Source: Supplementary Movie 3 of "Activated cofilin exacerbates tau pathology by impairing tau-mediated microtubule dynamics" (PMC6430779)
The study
The authors ask how the actin-severing protein cofilin relates to the microtubule-associated protein tau, using purified proteins, cell lines, mouse primary neurons, mice and C. elegans. Tau-P301S mice carry a mutant human tau linked to frontotemporal dementia; cofilin+/- mice have one cofilin gene copy removed.

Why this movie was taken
It is one of three matching movies of axonal mitochondria, from wild-type (Movie 1), Tau-P301S (Movie 2) and Tau-P301S; cofilin+/- (Movie 3, this one) mouse primary neurons. The neurons (cortical in the figure legend, hippocampal in the methods) were transduced at day 7 in culture with Mito-dsRed adenovirus, which labels mitochondria red, and grown in a microfluidic device. Axons in a microgroove were filmed by live fluorescence microscopy at day 14, at 37 °C. Single panel, 36 frames. The paper gives 10 min of time lapse; the frame interval is not stated, and no clock or scale bar is visible. Which end of the groove faces the cell bodies is not marked.

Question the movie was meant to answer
Do the labelled mitochondria move along axons of this genotype, how many, and in which directions?

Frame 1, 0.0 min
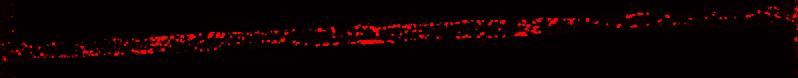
Axons from Tau-P301S; cofilin+/- neurons run as a narrow bundle through the microgroove, and Mito-dsRed shows only their mitochondria, so the axon membranes and microtubules are inferred. The mitochondria line up in at least two roughly parallel files that merge in places, which suggests several axons side by side. Most are short, separate dots or rods, as is typical of axons. A few longer or denser patches could be elongated mitochondria or neighbours too close to resolve, as in the close-up.

In axons generally, kinesin-1, coupled through Miro and TRAK adaptors, carries mitochondria outward along microtubules, and dynein brings them back. Many others stay docked, partly through syntaphilin, supplying ATP and buffering calcium locally. Tau binds and stabilises those microtubules, and mutant or excess tau can impair this traffic. The study asks whether cofilin, best known for severing actin, also affects tau's hold on microtubules; halving its gene dose tests whether that changes transport in P301S axons.

At this moment mitochondria populate the whole filmed length, unevenly, with crowded stretches and sparser ones. That shows supply reached these axons by day 14, but one frame cannot separate docked from moving organelles. Because the cell-body end is unmarked, later movements cannot be called anterograde or retrograde.

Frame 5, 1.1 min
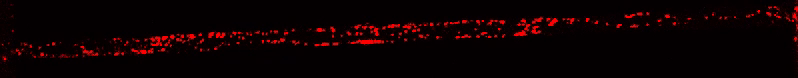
Most mitochondria in these axons stay docked over this first minute: nearly all the dots and rods, including the crowded clusters and the sparse stretch, keep their places and neighbours. Such a stationary majority is usual in mature axons, so it does not by itself indicate a tau defect.

A few organelles do shift. Beside the long, dense patch, a neighbouring rod shrinks to weak dots by 0.3 min and stays that way, while the gap at the patch's far end fills and reopens by 0.6 min. One or more mitochondria probably left or passed through a docked group, but at roughly 17 s per frame I cannot link them as one traveller. In the file above, a branched cluster loses one arm by 0.3 min and is separate from its neighbour by 0.6 min, with a faint dot now beside it. Overlapping mitochondria sliding apart explains this more simply than fission, though fission remains possible. Motors therefore probably still move some mitochondria here, but one minute cannot show whether halving cofilin matters.

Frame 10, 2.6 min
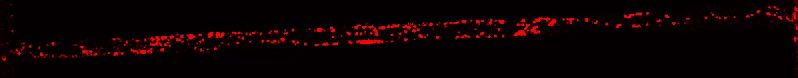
A motor probably drives a mitochondrion at speed through the sparse stretch and toward the crowded middle, past neighbours that stay docked. At 1.4 min a Mito-dsRed tail appears on a docked mitochondrion in the sparse stretch and is gone by 1.7 min, when a bar fills a gap farther in; by 2.0 min a fainter bar lies farther in again. Each hop covers about a tenth of the filmed length in roughly 17 s. One organelle on a microtubule would explain the even hops, but with one sighting per place the link is an inference, and the last sighting is weak.

A second, slower displacement follows where the crowded middle gives way to the sparse stretch. Mito-dsRed fills the space between a small dot and a slanted rod at 2.3 min; by 2.6 min the bar has shifted about one organelle length toward the crowded side and bridges to the next cluster, while the slanted rod keeps its place. Sliding fits better than stretching or fusion, though two frames cannot exclude those. Nearly all other mitochondria hold position, so these P301S; cofilin+/- axons pair a stationary majority with occasional runs in a direction that cannot yet be called anterograde or retrograde.

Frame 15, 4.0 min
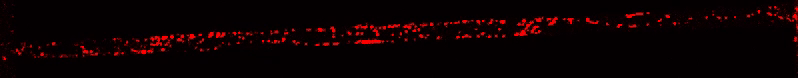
A motor very probably carries one elongated mitochondrion inward from the far, sparse end of the groove, past organelles that stay docked. At 3.1 min Mito-dsRed fills the gap between a slanted rod and a curved group near that end. By 3.4 min that gap has reopened and a bar links two docked mitochondria slightly farther in. The bar then lies about a tenth of the filmed length farther in at 3.7 min, and the same distance again at 4.0 min. The equal hops favour one organelle moving steadily along a microtubule; the short first hop may be a slow start or a different mitochondrion. Each docked neighbour reappears in its old place, which argues against successive fusion and fission. At 3.7 min the bar touches the same docked mitochondrion as the probable mover at 1.4 min, so they may share a track. Kinesin or dynein remains open. A streak along the end edge at 3.1 min is gone next frame and may be another mover.

Another mitochondrion creeps. In the upper file, between the crowded middle and the opposite end, a dot has been edging away from the sparse end since the first minutes, only a few organelle lengths by 4.0 min. Weak or intermittent pulling, or drag from tethers or actin, could make it so slow. A fragment at one end of the long patch also rejoins it from 2.9 min. The other crowded clusters remain docked.

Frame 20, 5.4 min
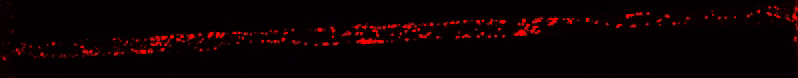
A motor very probably hauls the same elongated mitochondrion on into the crowded middle, where it slows. At 4.3 min a Mito-dsRed bar absent at 4.0 min lies just beside a docked cluster in the upper file, one more hop of about a tenth of the filmed length from its last position in the sparse stretch, which continues the earlier run at unchanged speed. By 4.6 min that spot is empty and a bar spans docked mitochondria less than half a hop farther on; at 4.9 min the step is shorter still, and at 5.1 min the bar has barely advanced. By 5.4 min those neighbours are separate again.

The docked mitochondria reappear in their old places after the bar passes, so this mover neither fused with them nor displaced them visibly. Its slowing could reflect motor switching, tau on the microtubule, or hindrance by crowded organelles; the movie cannot distinguish these. At 5.4 min a slanting bar appears farther along, between the upper and lower files, and may be the same organelle or another. The creeping dot has meanwhile settled at a new place in the upper file from about 4.3 min, probably docking there. Most other mitochondria still hold position.

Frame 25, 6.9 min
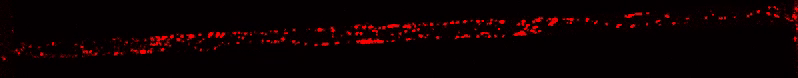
A motor probably starts an elongated mitochondrion along the upper file toward the sparse end, opposite to the earlier runs. At 6.3 min a Mito-dsRed bar extends from a docked dot on the far side of the crowded middle. By 6.6 min that dot stands alone in its old place and extra signal lies among docked mitochondria farther toward the sparse end; by 6.9 min a denser bar lies farther again along the same file. Three successive positions in one direction suit a single carrier, though the dense neighbours at 6.6 min make that sighting less secure.

Other traffic is briefer. In the sparse stretch a gap between docked mitochondria fills at 5.7 min, and another fills about an eighth of the filmed length farther in at 6.0 min; this could be a further inward run, on two faint sightings. In the lower file, Mito-dsRed fills the gap between a branched pair and the next dot at 6.0 min and the gap is open by 6.3 min, so a second axon probably carries a mover of unresolved direction. Fusion followed by fission could also bridge neighbours, but transit better explains their unchanged positions. At 6.9 min a short segment extends from a docked dot in the lower file. The docked majority is otherwise unchanged.

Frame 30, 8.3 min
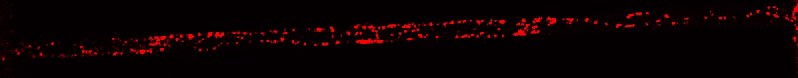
A motor probably keeps the elongated mitochondrion moving toward the sparse end of the groove, so this bundle supports traffic both ways. In the upper file, a Mito-dsRed bar farther along than at 6.9 min lies among docked mitochondria at 7.1 min, and by 7.4 min, after a longer hop, one fills the gap between a docked pair. By 7.7 min it has drawn away from the first and reaches only the second; by 8.0 min it extends beyond that one into previously empty axon, and by 8.3 min it is gone. The docked pair remains in place, favouring transit over fusion and fission. The uneven pace, two short steps after a long one, suggests a pause before it moved on. I cannot find it again at 8.3 min: a bar in the sparse stretch then is a docked rod of another file lengthening where it lay.

In the lower file, a short segment separates from a docked dot at 7.1 min, rejoins by 7.4 min and is gone by 7.7 min. From 7.4 min a new segment fills a gap close by and stays there, so a mitochondrion has probably arrived and docked, perhaps part of the same organelle. Near the far end an extra piece beside a cluster at 7.4 to 8.0 min is gone by 8.3 min, probably a brief stop. Opposite directions could reflect kinesin and dynein, but axon polarity is unmarked.

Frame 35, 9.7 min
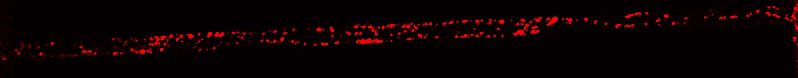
Docking and local jostling dominate most of this stretch, until a motor probably brings another mitochondrion through the sparse part of the bundle at its end. At 9.7 min a bright Mito-dsRed bar, absent at 9.4 min, reaches past a small docked mitochondrion on both sides near the far end of the groove. A new organelle passing over it fits the sudden appearance better than growth of the docked one, but a single frame gives no direction.

Earlier, where the crowded middle gives way to the sparse stretch, Mito-dsRed closes the gap between two docked groups by 9.1 min, keeps it closed at 9.4 min, and reopens it by 9.7 min with both groups in place. A mitochondrion pausing there in transit could do this, as could neighbours sliding against each other. The dense cluster just below it thins by 9.1 min and regains bulk by 9.4 min, probably a small shift or rotation of overlapping organelles rather than loss.

Over the film so far, these P301S; cofilin+/- axons keep a docked majority and pass a few probable movers, in both directions. Active cofilin competes with tau for microtubules (PMC8303701, PMC8509315), so less cofilin might help preserve these tracks, but showing a rescue requires counts against wild-type and P301S axons.

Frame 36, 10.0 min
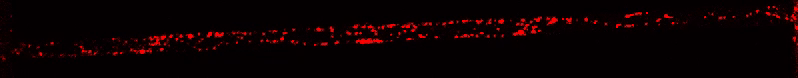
A motor probably carries the mitochondrion seen at 9.7 min on toward the crowded middle as the recording closes. By 10.0 min the bright Mito-dsRed bar has gone, leaving only the small docked dot that was there before it, and a new tail appears on a docked mitochondrion a little under a tenth of the filmed length farther in. Movers probably touched that same mitochondrion at 1.4 and 3.7 min, so the same track may be in use again. The direction is therefore probably inward from the sparse end, resting on two frames; a coincidence of two separate organelles cannot be excluded. Shortening or rotation of one organelle explains it less well, because the docked dot predates the bar and outlasts it.

Mitochondria in these P301S; cofilin+/- axons therefore still combine a docked majority with occasional fast runs at the end of filming: about three-quarters of the dots seen at the start still have one within a dot's width. That shows transport persists with mutant tau and halved cofilin, but not by itself whether it is improved over P301S alone.

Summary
Axonal mitochondria in these Tau-P301S; cofilin+/- neurons divide into a docked majority and a few probable movers. In axons generally, kinesin and dynein carry mitochondria along microtubules, while anchors such as syntaphilin hold others (PMC4930613), and the stationary share grows as cortical axons mature in culture (PMC6128875). Mito-dsRed shows only the organelles, so tracks, motors and anchors are inferred here.

About 94% of the dots seen at the start are matched in place at 1.4 min and about 77% at 10.0 min, against roughly 27% by chance; dimming and slight drift also lower the later figure. Against them, a probable mover crosses the sparse stretch inward at 1.4–2.0 min. The best-supported run goes from the far end at 3.1 min into the crowded middle by 5.1 min, in even hops of about a tenth of the filmed length per 17 s from 3.4 to 4.3 min, then slowing. At 6.3–8.0 min one probably runs the other way along the upper file. A last one appears at 9.7 min and is probably farther inward at 10.0 min. One dot creeps a few organelle lengths over four minutes and settles, and a segment stays in a new place in the lower file from 7.4 min.

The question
The movie answers mostly. Labelled mitochondria very probably do move in these axons, but most stay docked. I link the sightings into about four fast runs, three inward from the sparse end and one toward it, plus several short or single-frame events. Inward hops of this size in the sparse stretch are more frequent than shuffled frame order would give (seven against about two), though each link remains an inference at this interval. Anterograde and retrograde cannot be assigned without the cell-body end. Counting large, brief bars in the same way gives 47 in the wild-type movie, none in Tau-P301S and 17 here. That order fits a partial rescue, but the P301S bundle is dimmer and holds less than half as many resolved objects, and each genotype is one bundle, so kymograph counts from many axons are needed.

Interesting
First, docked mitochondria keep their places while probable movers pass. They may be firmly anchored, leaving tracks free beside them. I am fairly confident of their stability, less of the mechanism. Syntaphilin knockdown, or an axon membrane marker to exclude passage in adjacent axons, would test this.

Second, the best-supported mover keeps its speed through the sparse stretch and slows in the crowded middle. Crowded organelles, tau-rich microtubules or a motor change could slow it. Confidence in the slowing is moderate, in its cause low; faster imaging with tau labelled in the same axon would decide. The movers also look longer than most docked mitochondria, which could be real or stretching by motion during a long exposure.

Third, crowded stretches persist for ten minutes beside sparse ones. They could mark energy-demanding sites, tau-rich microtubules that hinder motors, or simply overlapping axons. I am confident that the pattern persists, but not of its cause. Sparse axon labelling, local ATP sensors and tau imaging would separate these, with the other two genotypes showing whether crowding depends on tau or cofilin.

